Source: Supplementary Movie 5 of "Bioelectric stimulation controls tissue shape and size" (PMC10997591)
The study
The authors grow hollow, single-layered cysts of MDCK-II canine kidney epithelial cells in a Geltrex hydrogel, apply a direct-current electric field in a perfused bioreactor, and follow the tissues over time.

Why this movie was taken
It is a live viability check on a cyst exposed to the field. Left panel: 10x transmitted light (grey). Right panel: ethidium homodimer-1 (EthD-1, red), a dye that marks dead cells; it was loaded for 1 h before stimulation and, when perfusion was used, kept in the perfusion medium. No inhibitor is mentioned. A printed label gives the time and whether the field is off or on ("Field ->" when on). Frames are 10 min apart; scale bar 50 µm. The supplement states 1 h off, 4 h on, 3 h off, but the printed clock runs from 0 to 1200 min, so the field label in the frames should be followed. The current used for this cyst is not stated.

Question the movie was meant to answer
What happens to the cyst's size and outline before, during and after the field, and does the EthD-1 signal give any evidence of cell death?

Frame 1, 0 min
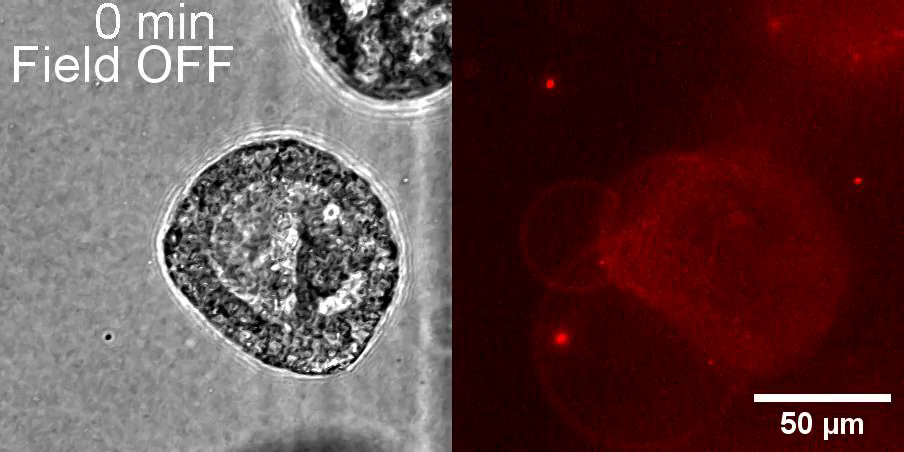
The cyst is a closed shell of MDCK-II kidney cells, one layer thick, surrounding a fluid-filled lumen. In cysts like this, the basal surface normally faces the gel and the apical surface faces the lumen, with tight junctions sealing the cells together. Na+/K+-ATPase on the basolateral side powers ion transport; chloride secreted apically draws sodium and water after it, and the resulting lumen pressure is balanced by tension in the cell layer. A direct-current field could disturb this balance by driving ions across the shell, altering transporters or signalling, or simply by injuring cells, and EthD-1 tests the last option: it enters only cells whose membranes have failed and brightens on binding their DNA.

Before stimulation, the cyst is about 85-90 µm across, with a smooth, continuous, slightly angular outline and no obvious breaks or shed cells at its outer edge. A textured cell layer surrounds a paler, irregular interior, probably the lumen, though cells above and below the focal plane obscure its boundary. The cyst shows only diffuse, weak EthD-1 signal without bright nuclei, so there is no clear sign of dead cells in its wall. The few bright spots lie mostly outside it, probably debris or isolated dead cells in the gel, and the faint rings there are likely out-of-focus light. This is the baseline for later size and death signal.

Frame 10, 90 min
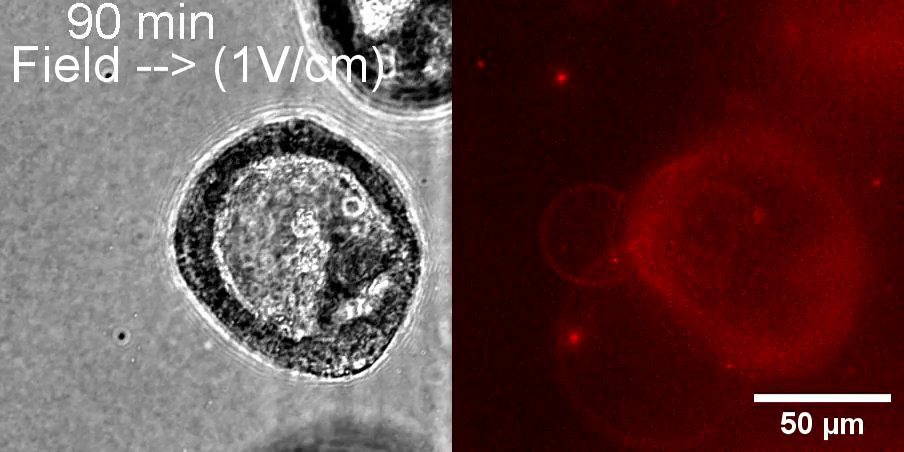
The cyst has begun to inflate within half an hour of the 1 V/cm field switching on. Its size was nearly constant through the field-off hour, but by 90 min it has gone from about 87 µm to roughly 91 µm along the field axis and 96 µm across it, while the slightly angular outline becomes rounder. The paler lumen looks larger and the wall thinner and more sharply bounded, as expected if fluid enters and stretches the cell layer. Focus also shifted after field onset, so the wall's apparent thinning is less certain than the outward growth.

The speed favours water following field-driven ions into the lumen over proliferation, which takes many hours. Cell swelling could contribute, and these frames cannot identify the transporter or channel involved.

EthD-1 shows no new bright nuclei in the wall, so the expansion is not accompanied by detectable cell death. The faint spot inside was already visible before the field, perhaps a shed cell or debris.

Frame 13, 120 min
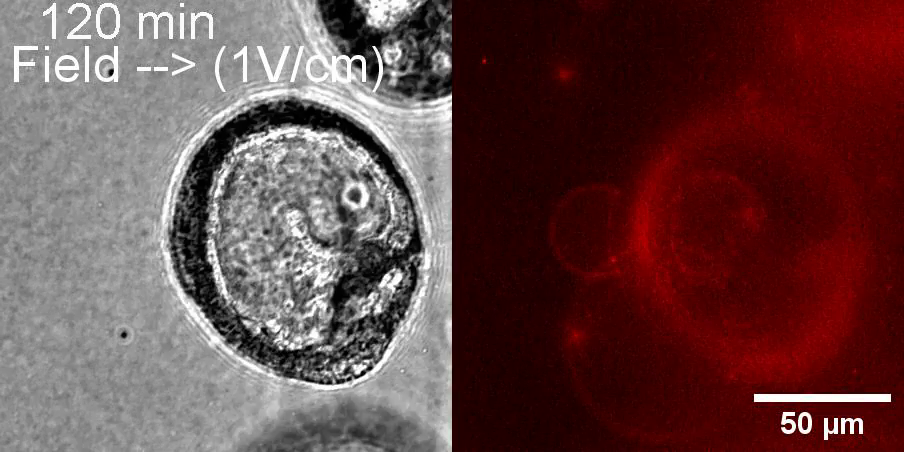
The cyst keeps inflating under the field, probably because ions, and water after them, enter the lumen faster than they leak out. It grows from about 90 to 94 µm along the field and from 96 to 107 µm across it, with most of the gain after 100 min, and the outline becomes rounder. The paler interior enlarges with the outer edge, which fits lumen filling better than cell swelling alone.

The cell layer does not stretch evenly. It thins along the rim between the across-field pole and the downstream side, but stays thick on the upstream side. A dark band of cells inside, perhaps a partition cutting off a smaller lumen, narrows as the main lumen bulges around it. The outline stays flatter beside it, so these cells may be resisting stretch. Cells shifting within the wall could also contribute.

EthD-1 remains a diffuse haze along the wall without new bright nuclei, so there is still no detectable cell death, and continued inflation suggests the seal is largely holding.

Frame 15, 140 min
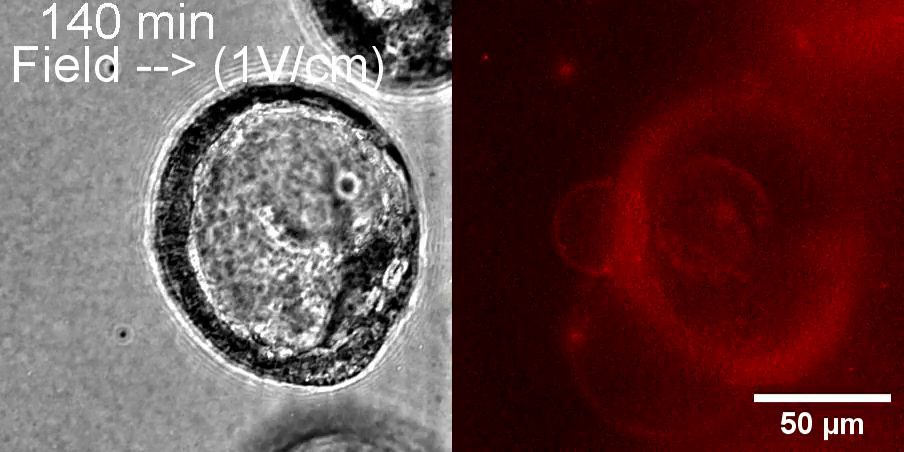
Fluid probably continues to enter the lumen faster than it leaks out: the cyst widens from about 94 to 98 µm along the field and from 107 to 111 µm across it. The gain is spread over both 10-min steps. The upstream wall and the across-field pole where the rim was already thinning move outward while the opposite sides barely shift, so local resistance from gel, neighbours or stiffer cells may be steering the expansion.

The main lumen now spreads toward the downstream wall, and the dark internal band is narrowed and pressed toward that wall. This supports cells being compressed or flattened by lumen pressure, though focus could contribute. The wall thins further at the expanding pole, but the upstream layer stays thick despite moving outward. Passive stretch alone does not explain that well; cell swelling, height change or redistribution are possible.

EthD-1 haze follows the wall without new bright nuclei, so this remodelling still shows no detectable cell death.

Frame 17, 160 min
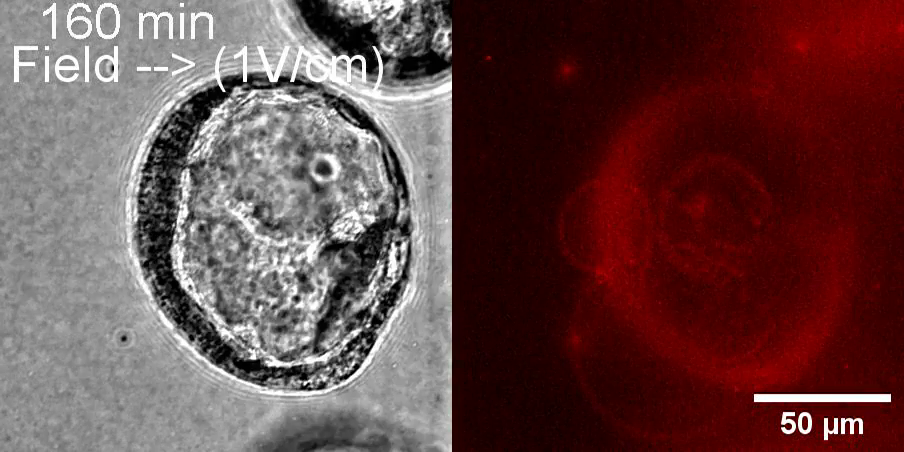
The cyst is still gaining volume, probably through continued net fluid entry into the lumen, widening from about 98 to 102 µm along the field and from 111 to 117 µm across it.

The whole cyst is also displaced. Its upstream wall advances about 7 µm while the downstream wall retreats 4-5 µm, although a speck in the gel barely moves. The adjacent cyst also encroaches, so a push from an enlarging neighbour or gel deformation is likely; directed cell movement is possible.

The upstream cells now look taller, with the wall going from roughly 13 to 16 µm, while the rim toward the downstream side thins further. This strengthens the case against uniform passive stretch: upstream cells may be swelling, contracting laterally or gathering there. The lumen surface becomes more faceted, probably where taller and flatter cells meet. The internal band persists without narrowing further.

EthD-1 shows no new bright nuclei; the pre-existing faint spot shifts upstream with the cyst.

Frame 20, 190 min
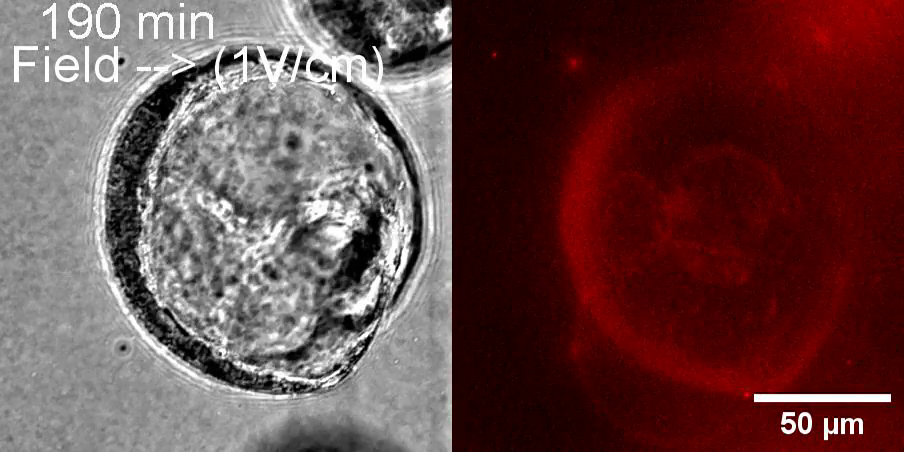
The cyst suddenly inflates faster: it widens slowly from about 102 to 105 µm along the field by 180 min, then reaches about 117 µm in 10 min, while the across-field width ends near 124 µm. Both opposite walls now move outward along the field, the upstream one farther, so this is real expansion and not only the displacement seen before; the neighbour no longer encroaches, so its push cannot explain this step.

The burst accompanies a change in the dark internal band, which narrows and breaks up as the nearby downstream wall bows out. Perhaps folded or constraining cells are yielding to lumen pressure, adding wall area or joining compartments. A focus change at 190 min keeps this tentative.

The upstream layer stays about 15 µm thick while the opposite rim is thin, so the asymmetry persists despite stretch. No new bright EthD-1 nuclei appear, and the closed, expanding outline argues against rupture. The old faint spot dims, probably as it leaves focus.

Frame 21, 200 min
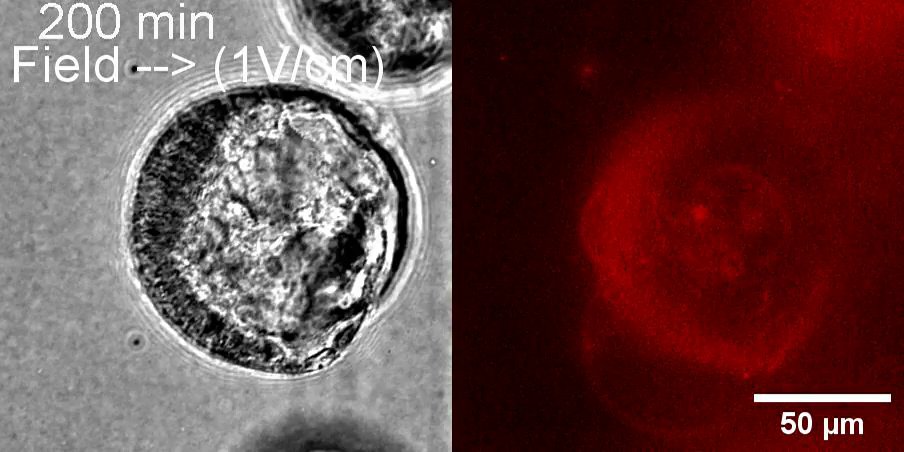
The cyst partly collapses while the field is still on, most likely because its seal gives way and lumen fluid escapes. It shrinks within 10 min from about 117 to 103 µm along the field and from 124 to 106 µm across it, losing roughly a third of its volume. Specks in the gel move several micrometres toward the cyst, so the matrix it had pushed outward is recoiling, which a focus change would not produce.

Cell junctions probably opened briefly under wall tension, much as regenerating Hydra spheroids rupture and deflate once stretched past a threshold (PMC8664257); very rapid reabsorption is less likely. The opening itself is not resolved, but pale granular material that was absent at 190 min now lies against the outside of the thin rim facing the neighbouring cyst, so lumen contents or cells may have come out there. The closed outline at 190 min therefore did not mean the seal would hold.

As the cell layer retracts, the upstream wall thickens from about 15 to 25 µm or more and becomes striated, consistent with cells shortening laterally and growing taller, although a tilted view may exaggerate this. The old EthD-1 spot probably returns to focus; the wall shows no new bright nuclei, so leakage occurs without detectable cell death.

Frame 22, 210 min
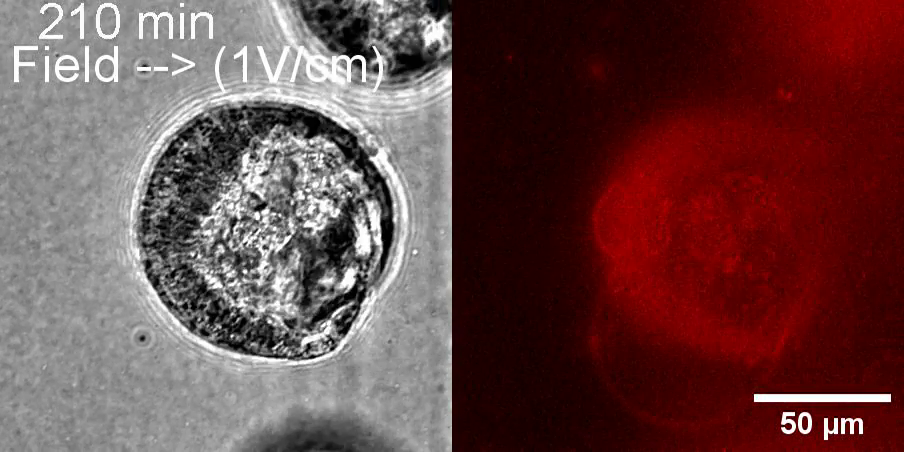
The cyst goes on deflating with the field still on, but more slowly: its width falls from about 103 to 96 µm along the field and from 106 to 96 µm across it, losing roughly another fifth of its volume. Lumen fluid is probably still leaving faster than it enters, so a junctional opening, if that is the route, has lasted longer than the "brief" breach I suggested. It still exceeds its starting size of about 87 µm, and nearby gel specks keep moving inward with it.

The retracting layer also thickens beyond the upstream side, including at the across-field pole where the rim had been stretched thin, while the paler interior shrinks. This suggests the thinning was largely reversible, with elastic recoil or actomyosin contraction making cells taller again. The downstream rim stays thinner, so the asymmetry survives.

EthD-1 shows broader haze and a faint rounded outline upstream, probably out-of-focus light, but no bright nuclei indicating death.

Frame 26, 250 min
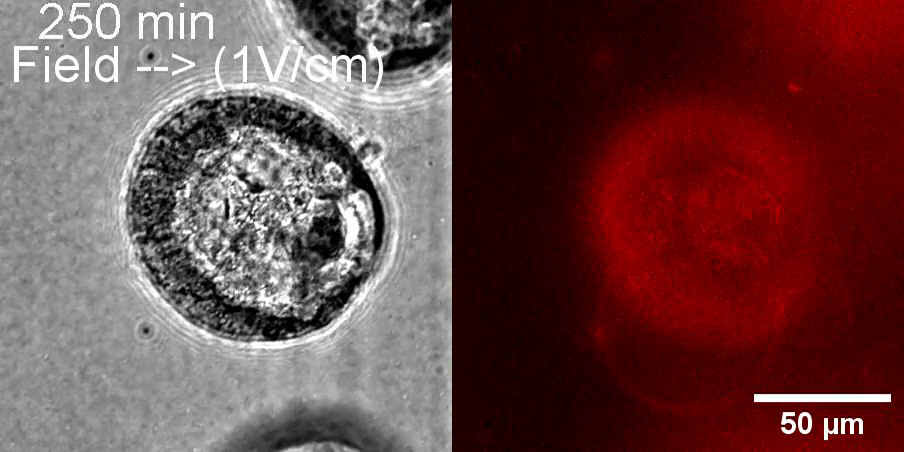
The cyst stops losing fluid and starts to refill with the field still on, so its seal has probably closed again while ion and water entry continues. Its width falls from about 96 to 91 µm by 220 min, holds until 230 min, then recovers to about 94-95 µm by 250 min. The rebound is small, but the paler lumen also widens and the upstream wall thins from roughly 24 to 19 µm. Inflation, leak and resealing resemble the osmotically driven inflation and deflation cycles of regenerating Hydra spheroids (PMC8664257); one slight rebound does not establish a cycle.

As the pointed downstream corner rounds off, the wall becomes a more even ring. The downstream rim remains thinnest and the dark internal band persists as a compact patch beside it. The cyst also shifts several micrometres upstream relative to a gel speck.

The granular material that appeared outside the rim at the collapse now includes a distinct round body on the surface facing the neighbour, perhaps an extruded cell, a bleb or expelled debris. It shows no bright EthD-1 signal, nor do nuclei in the wall, so there is still no detectable death.

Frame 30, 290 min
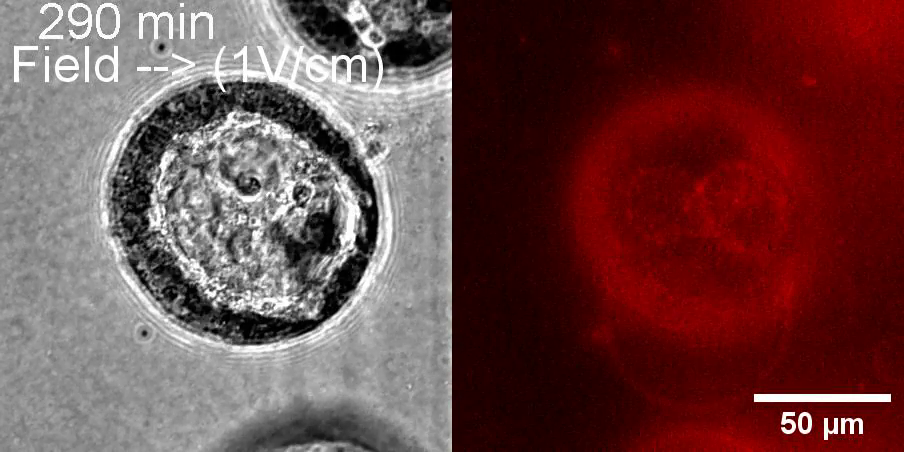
The cyst is refilling steadily under the continuing field, so its resealed layer is again holding fluid as ions and water enter the lumen. It widens fairly gradually from about 94 to 100 µm in both directions, a gain of roughly a fifth in volume. This strengthens the case that the small rebound began a second inflation phase, although it remains well below its earlier peak. Gel particles near the across-field pole move outward by several micrometres, consistent with real pushing on the matrix, though some drift is possible.

The upstream wall advances about 8 µm while the downstream wall slips back slightly, so growth remains biased upstream. The upstream layer stays about 16-18 µm thick as the lumen widens, again arguing against simple passive stretch; cells may be keeping their height or redistributing.

Inside, the lumen edge sharpens and a rounded profile appears, perhaps a small compartment, fold or cell body. Faint EthD-1 outlines and a weak central spot emerge there, possibly through refocusing; no bright nuclei mark wall-cell death.

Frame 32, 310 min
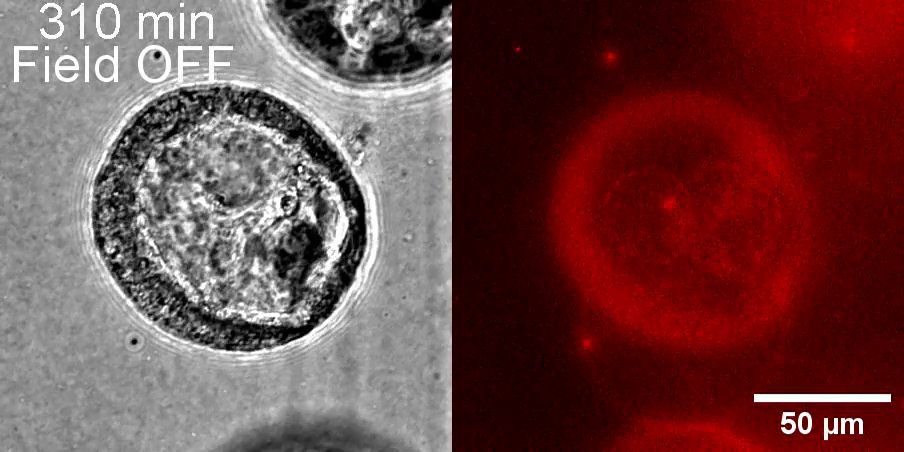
The cyst stops inflating once the field is off: after growing steadily until 290 min, it stays near 98-100 µm across through 310 min. This is what would be expected if the field was driving the net ion and water entry, although 10-20 min is too short to separate that from a natural pause. Because it neither shrinks nor caves in, the cell layer is probably still sealed, and its ordinary ion transport may be roughly offsetting leakage. The taller upstream cells, about 17 µm, and the thin downstream rim persist, so this asymmetry does not need a continuing field over this time. Most of the cyst's displacement is shared by gel specks and the neighbour, so it is drift rather than migration.

One small EthD-1 point brightens in the interior, coinciding with a dark body that shifts several micrometres upstream within the cyst, so it may be a dead shed cell or fragment in the lumen. It is probably the faint spot seen inside the cyst since before the field, not a new death: points in the gel sharpen in the same step, so refocusing explains the brightening. The wall still shows no bright nuclei.

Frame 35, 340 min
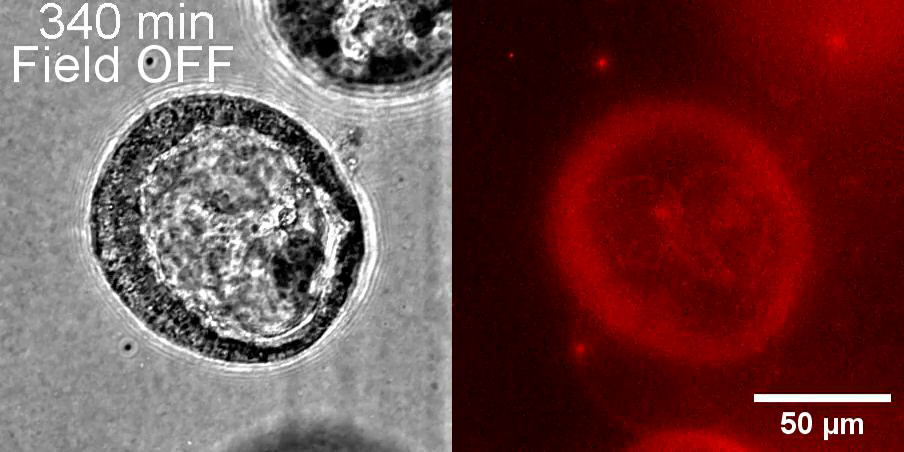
With the field off, the cyst neither refills nor collapses: it holds near 98-100 µm across from 310 to 340 min, and its outer drift is mostly shared by the gel specks. The longer plateau strengthens the case that net filling needed the field, and suggests the cell layer is still sealed, with ion-driven fluid entry and leakage roughly balanced.

Within that stable outline, the cell layer evens out. The upstream cells stay tall, about 17-19 µm, while the thin rim facing the neighbour and part of the downstream wall thicken gradually and the lumen becomes rounder. The asymmetry I called independent of the field may therefore be relaxing slowly, perhaps as tension redistributes cells around the shell, although focus could contribute. A small wedge of lumen deepens into the downstream wall, possibly between neighbouring cells, without breaching the outer edge.

The interior EthD-1 point softens rather than multiplying, and no wall nuclei brighten, so death still shows no spread.

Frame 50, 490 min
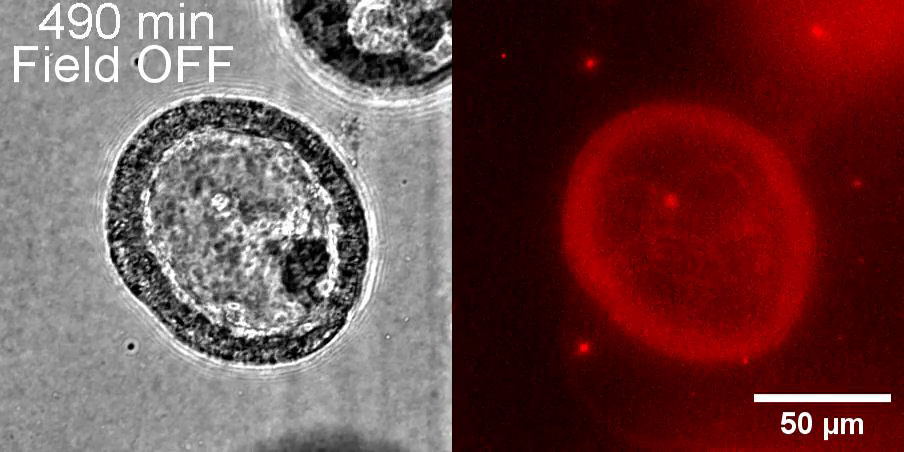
With the field off, the cell layer keeps evening out over two and a half hours while the cyst contracts only slightly, mainly along the former field axis (about 98 to 95 µm). The upstream cells shorten from roughly 18 to 15 µm and the thin downstream and lower walls thicken from about 7-8 to 12-14 µm. Because the tall cells shorten without the cyst expanding, stretch cannot explain it; cells probably redistribute or equalise their tension, so the asymmetry is slowly reversible. The upstream wall retracts about 5 µm, partly undoing the earlier upstream displacement. The wedge in the downstream wall closes by about 390 min, and the slow shrinkage suggests leakage or absorption slightly exceeds secretion, without a rupture.

The single interior EthD-1 point now coincides with a distinct granular body, supporting a dead shed cell or fragment in the lumen. The tiny point at the outer edge was already there before the field and only comes back into view. Diffuse EthD-1 signal over the wall climbs by about a fifth, perhaps slow dye uptake, but no bright nuclei mark death within the wall.

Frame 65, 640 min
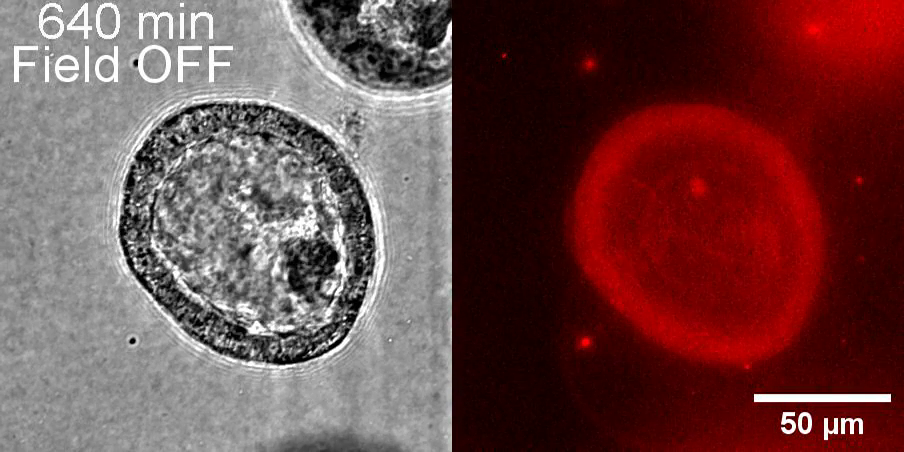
The cyst keeps losing a little lumen fluid without the field. Its width falls gradually by about 3 µm along the former field axis and 1-2 µm across it, leaving it roughly 93-96 µm across, still larger than at the start. The slow, step-free decline argues against another rupture; slight leakage or absorption in excess of secretion is more likely.

Most of the loss comes from the upstream side, whose wall retracts about 5 µm while a nearby gel speck barely moves. The adjoining lower flank flattens, bringing back some of the pre-field angularity, probably as lumen pressure falls and cell tension or the gel shapes the shell more. The wall is now fairly even, about 12-15 µm thick, so the field-associated asymmetry has largely relaxed. The dark cell patch persists.

The granular body and its EthD-1 point travel together about 10 µm, much farther than the nearby cell patch, supporting loose dead material in the lumen. The point softens, and no wall nuclei brighten.

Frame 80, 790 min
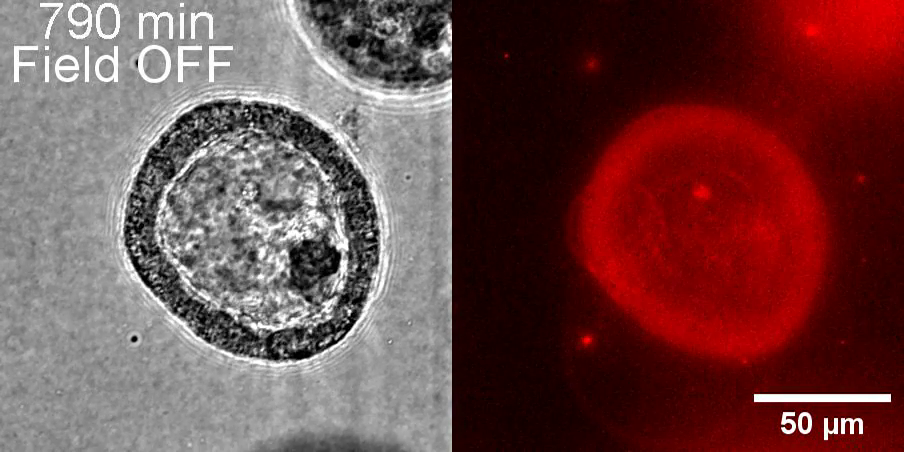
With the field off, the cyst goes on settling very slowly: it stays close to 94 µm along the former field axis and 95-97 µm across it, but its outline rounds in slightly all round, a loss of about 4% of its volume and no slower than in the previous two and a half hours. Leakage and absorption therefore probably still exceed secretion by a little across a sealed layer. The cyst remains well above its original 87 µm, perhaps because the gel yielded, the layer remodelled or cells grew over 13 hours.

The wall evens out a little further, to about 13-14 µm around most of the shell, and the lumen narrows by perhaps 1-2 µm, which is close to what focus alone could produce. The dark patch gathers into a more compact, sharply bounded clump against the downstream wall, possibly cells rounding up or contracting together. A diffuse EthD-1 patch over its inner end becomes slightly brighter than most of the wall. Stacked cells could produce this, but some of them may be taking up dye; no separate nucleus stands out.

The single EthD-1 point still coincides with the granular body and now shifts only a few micrometres, so this material may be lodged rather than freely drifting. No wall nuclei brighten.

